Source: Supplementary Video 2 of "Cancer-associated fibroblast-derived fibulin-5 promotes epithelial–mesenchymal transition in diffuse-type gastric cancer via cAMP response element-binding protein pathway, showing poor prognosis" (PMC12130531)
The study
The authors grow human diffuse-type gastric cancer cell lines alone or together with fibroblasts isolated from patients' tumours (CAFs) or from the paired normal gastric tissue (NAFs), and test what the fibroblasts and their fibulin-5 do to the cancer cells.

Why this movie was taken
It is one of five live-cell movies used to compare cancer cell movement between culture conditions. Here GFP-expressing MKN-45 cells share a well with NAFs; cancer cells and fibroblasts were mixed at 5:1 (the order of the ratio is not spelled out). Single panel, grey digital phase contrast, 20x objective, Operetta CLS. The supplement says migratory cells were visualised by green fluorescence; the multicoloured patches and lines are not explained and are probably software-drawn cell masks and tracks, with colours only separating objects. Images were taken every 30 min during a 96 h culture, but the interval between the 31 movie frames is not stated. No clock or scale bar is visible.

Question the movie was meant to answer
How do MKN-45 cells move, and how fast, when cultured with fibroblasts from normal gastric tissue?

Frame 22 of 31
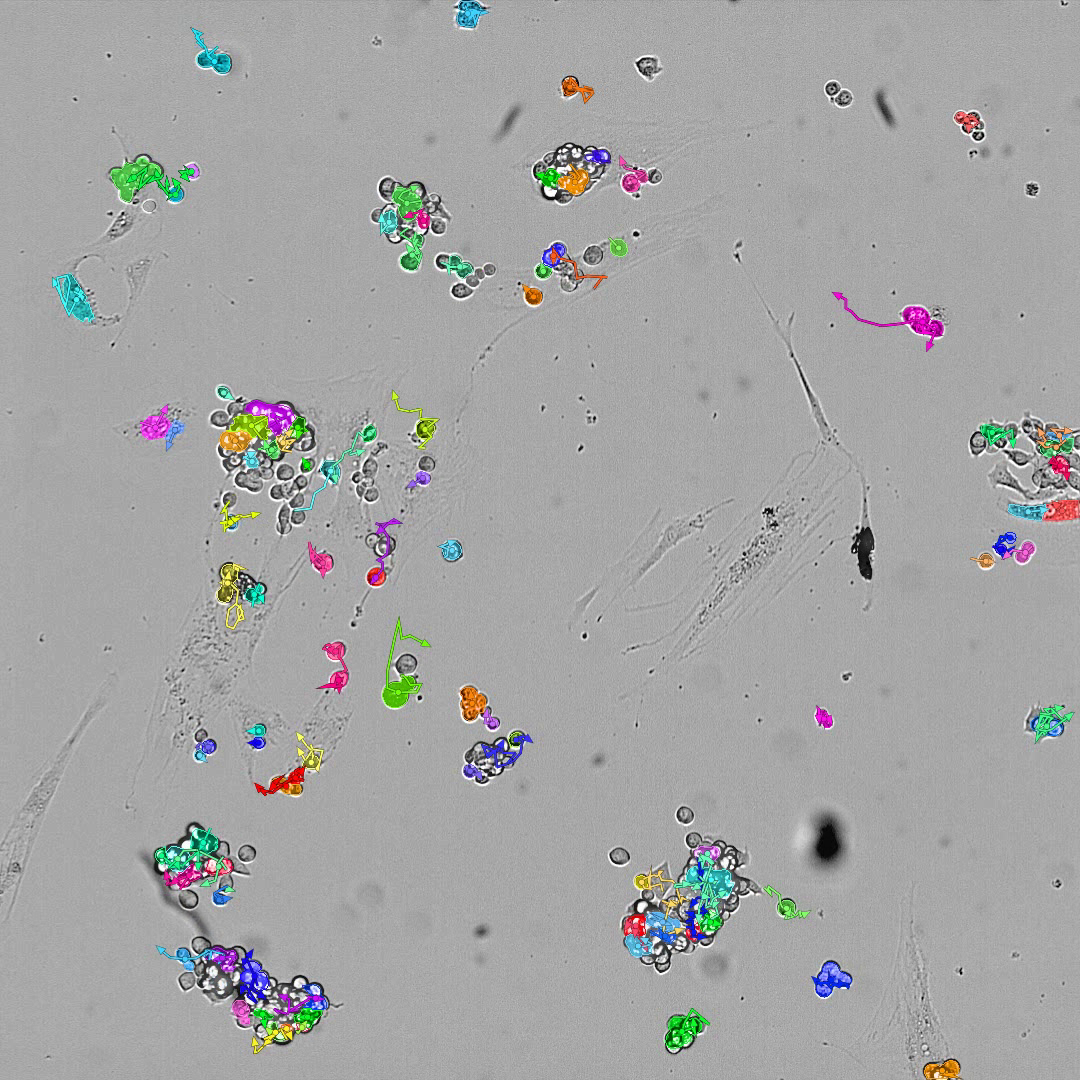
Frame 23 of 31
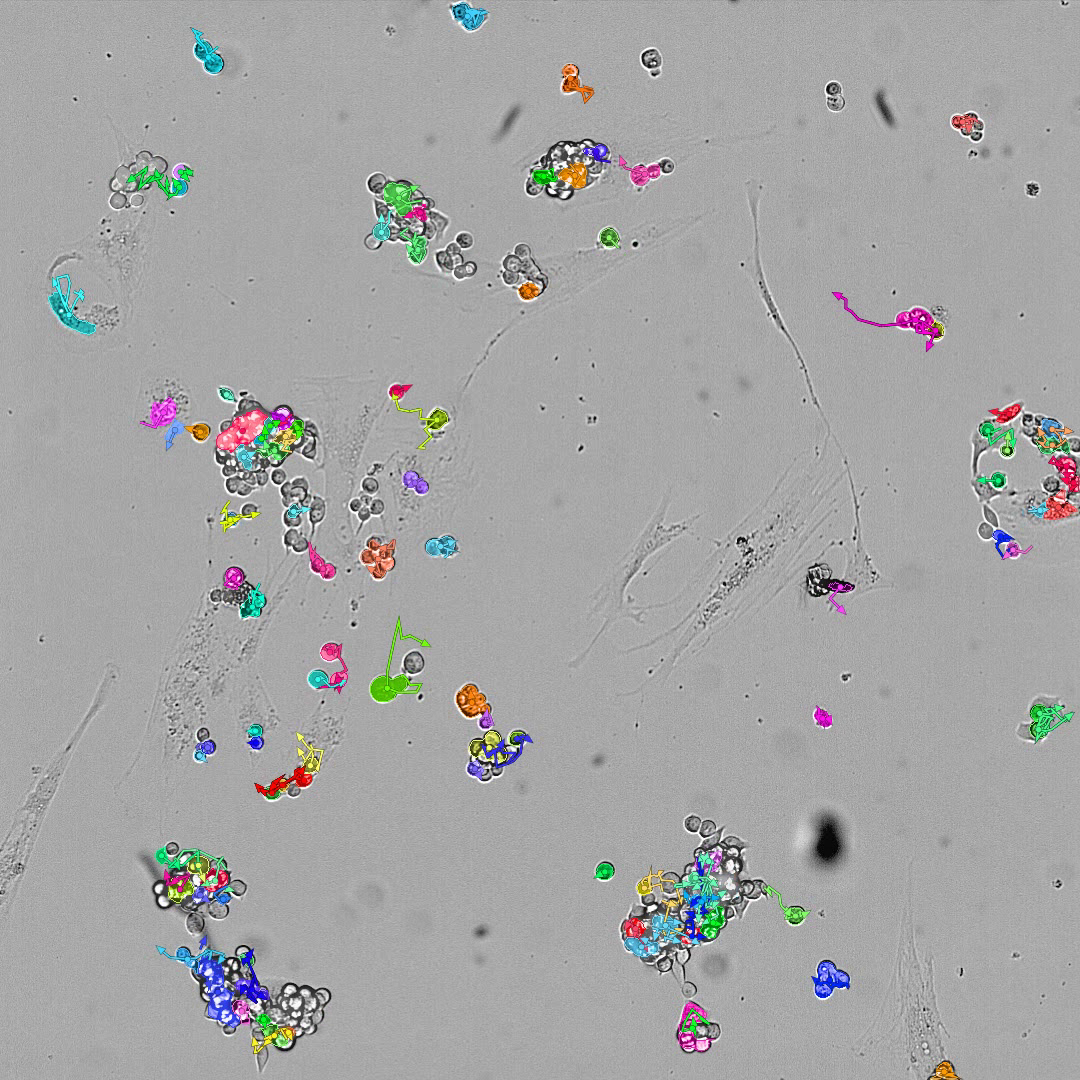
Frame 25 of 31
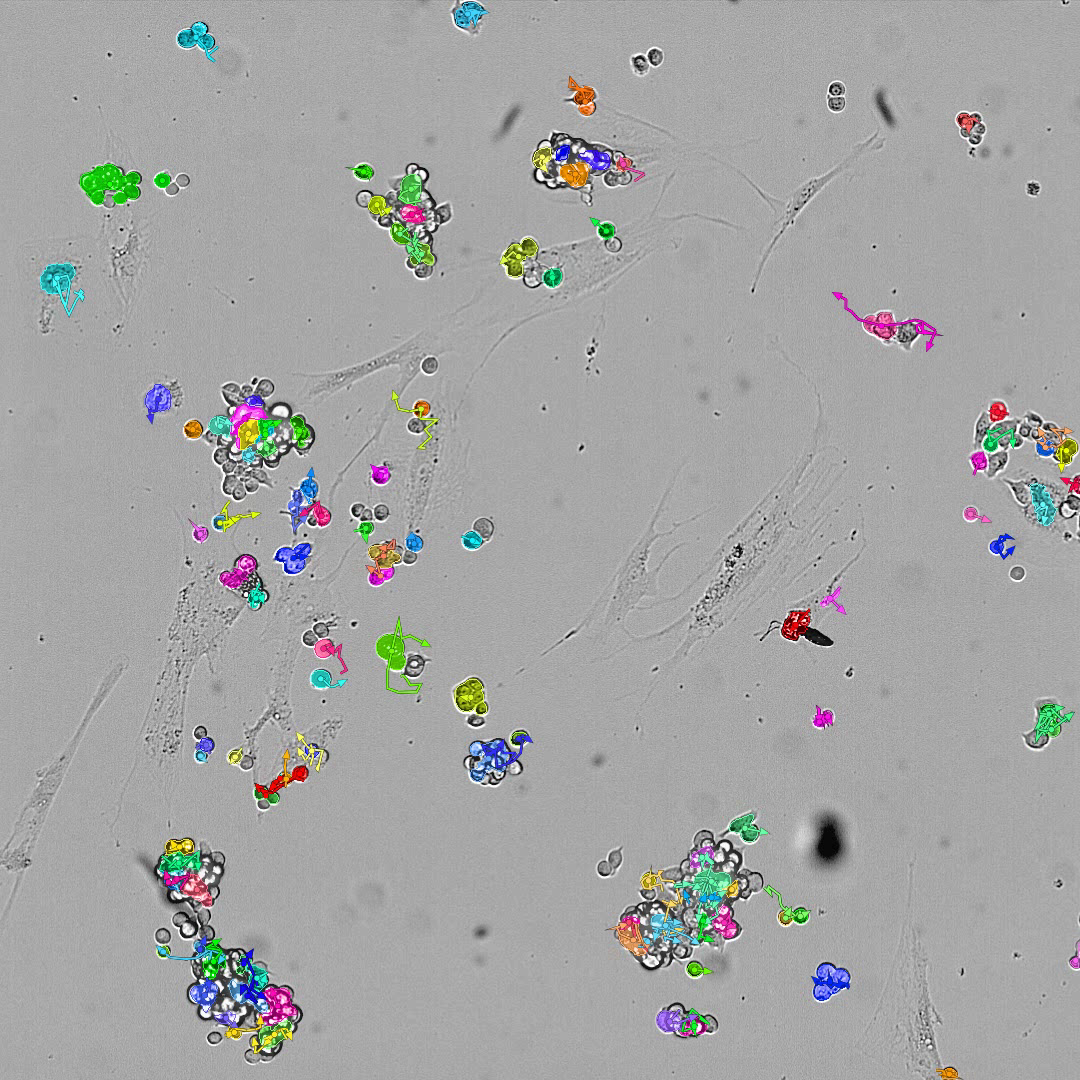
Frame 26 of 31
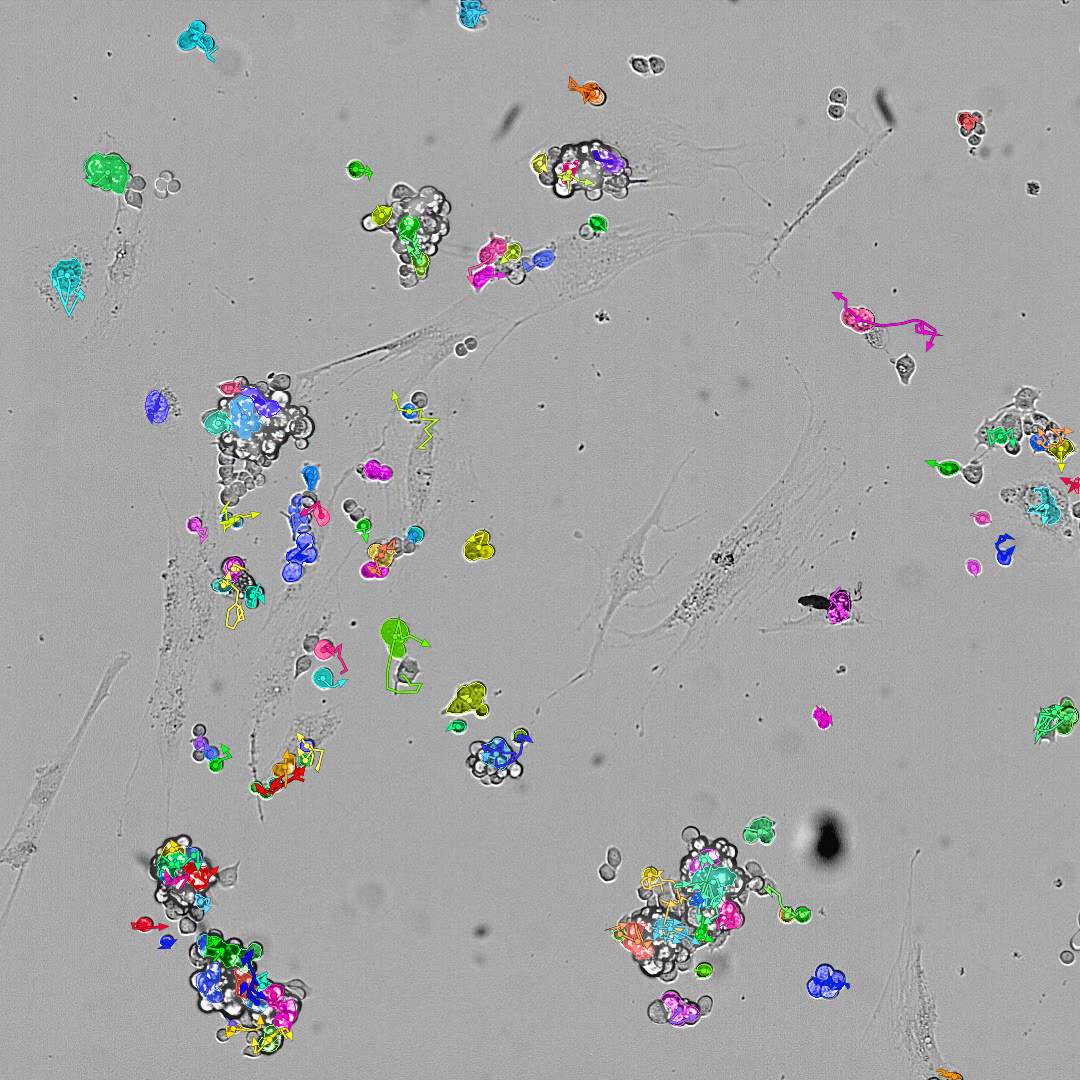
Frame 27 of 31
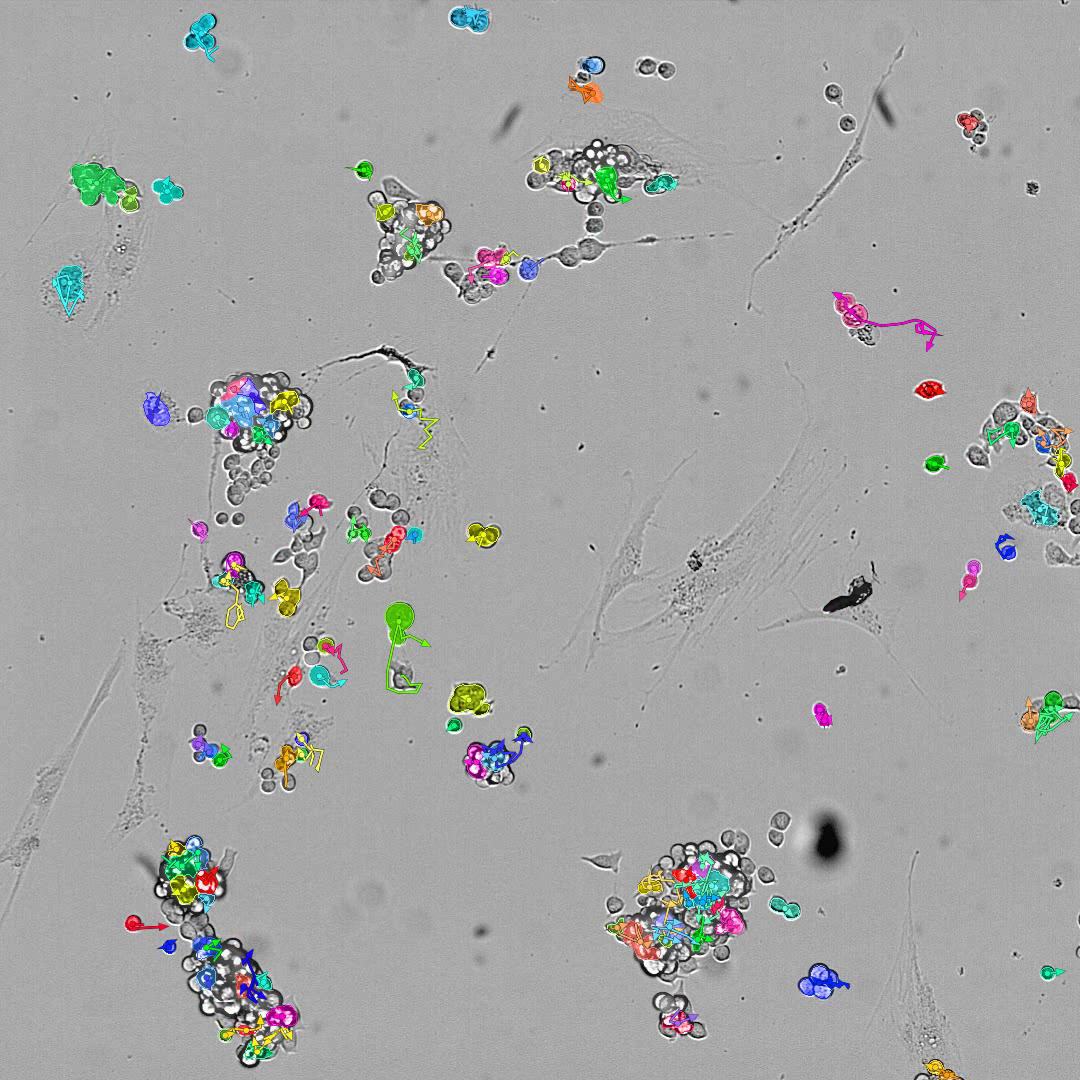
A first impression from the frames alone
MKN-45 cells may flatten or crawl out where a fibroblast has just withdrawn. Twice, tapered or flattened cancer cells appear beside ground a NAF has recently vacated: around the edge clump when its NAF becomes a crescent (22-23), and along the upper side of the large clump at frames 28-30, after the NAF there collapses into a cord at 27. Weakly adherent cells could grip matrix or membrane residues left by a fibroblast. This is a footprint hypothesis. Mechanical release is an alternative, and the large clump already had a few pointed edge cells near frame 19, so the link is not exclusive.

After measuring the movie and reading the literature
Pointed cancer cells do not need fibroblast footprints
Gastric cancer cells at clump edges sometimes flatten and grow points near ground a fibroblast has left, but cells in a dish without any fibroblasts do this too, so the fibroblast is not required; whether it makes the shape more common was not measured.

The main missing test comes first: I could not measure whether cancer cells spread more often on ground a fibroblast has vacated than elsewhere. A tip counter marked fibroblast fragments and missed visible tapered cancer cells, and a footprint map was swamped by halos and debris. What follows is about occurrence, not frequency.

The two episodes exist. At the right edge, a large flat fibroblast-like cell shrinks to a crescent at frame 22, and spread or pointed cells border the gap at 22-24. Beside the large left clump, a fibroblast narrows at 26 and becomes a cord at 27, and pointed cells stand on the clump's rim at 28-30.

In both, tapered cells were already there. The edge clump had a pointed cell at 14, a flattened one at 16-18 and tapered ones at 20; the large clump had them at its upper left at 19, 20 and 22-24, and on other sides. The named withdrawals therefore did not start the behaviour. This is not a full refutation: fibroblasts had visited both sites earlier, and the large clump's rim was fairly smooth at 27 before new points at 28, as a footprint or a release would predict.

The monoculture is the stronger control, because no fibroblast has ever been there. In 4 of 4 larger clumps I enlarged, MKN-45 cells at the edge flatten, become bipolar or point outwards, and change between frames. These clumps were chosen from an overview, scored by eye and unblinded; smaller groups stayed mostly round. Similar cells occur in Videos 3-5 away from fibroblasts, though earlier visits there cannot be excluded. So a fibroblast is not required. Equal frequency is not shown: the raw tip counts were in fact higher in the NAF movie, but that count is invalid.

My best account is spontaneous, reversible spreading of clump-edge cells, about 70%, with fibroblast pulling possibly opening the gap at frame 22. The cause of spreading is inferred.

The source paper reduces these movies to mean speed; its Transwell images show more elongated MKN45 cells with fibroblasts, which could be a general shift. The footprint idea is already published with proper controls: CAFs leave membrane tracks that breast cancer cells adhere to and follow (PMC10431708). MKN45 cells adhered best on laminin 511-E8 without enlarging notably (PMC9164087), so shape may be a poor readout of grip in this line.

Verdict: shapes real, proposed link not supported, modest enrichment untested, interest low.

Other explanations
1. Mechanical release or pulling by the contracting NAF: cells stretch around an opened gap at 22-23 and a thin NAF margin ran there at 20. About 35% that it contributes to that one of two episodes; not exclusive; not needed for the shape as such.
2. Fibroblast footprint (membrane tracks or matrix). For: NAF did occupy the ground beside the edge clump and near the large clump; new points at frame 28; documented for CAFs and breast cancer cells. Against: not required, 4 of 4 enlarged larger monoculture clumps show the shape. No residue is visible and no enrichment was measured. About 15% that it contributes here.
3. Soluble NAF/CAF signals causing a more elongated shape: compatible with a check, cannot explain the monoculture cells. About 20% as a modifier of frequency.
4. Misidentified cells (NAF pieces taken for cancer cells): possible for some at frame 23, as grey cells carry no visible GFP; unlikely for most, which match monoculture cells. About 10%.

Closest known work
PMC10431708 (passages opened; Sci Adv 2023), nearest: migrating CAFs leave beta5-integrin-anchored membrane tracks; MDA-MB-231 cells seeded after CAF removal adhere preferentially on tracks and follow them, and the preference is lost when tracks are removed. Same: the footprint idea. Differs: breast cells, imaged tracks and removal controls; here gastric cells, label-free, no track seen. Left as new: only a possible gastric-cell, normal-fibroblast case, which these movies do not show.
PMC9164087 (passages opened): MKN45 adhesion was highest on laminin 511-E8, with no major change in MKN45 cell area; coated protein rather than fibroblast residue.
Title/abstract only: PMC5253696 (fibroblast fibronectin matrix guides carcinoma collectives), PMC6342997 (cancer cells migrate on living fibroblast protrusions), PMC8257581 (cells respond to their own substrate trails).

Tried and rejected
Automatic counter of sharp tips (the first returned nothing). Raw result against my reading: 6.5-7.7 tips per 1000 px in the NAF movie versus 0.6-1.5 in monoculture (strictest threshold). Rejected because most marked tips in the NAF movie sat on fibroblast fragments and debris while plainly tapered monoculture cells were missed. Results for Videos 3-5 were computed but never analysed.
Texture-based cumulative NAF footprint map: rejected because halo, debris and background were included over much of the field.
Timing as a complete refutation: withdrawn, because earlier NAF visits to both clumps are visible.
Overlay tracks were not used as movement data. Shapes were judged by eye, not blinded.

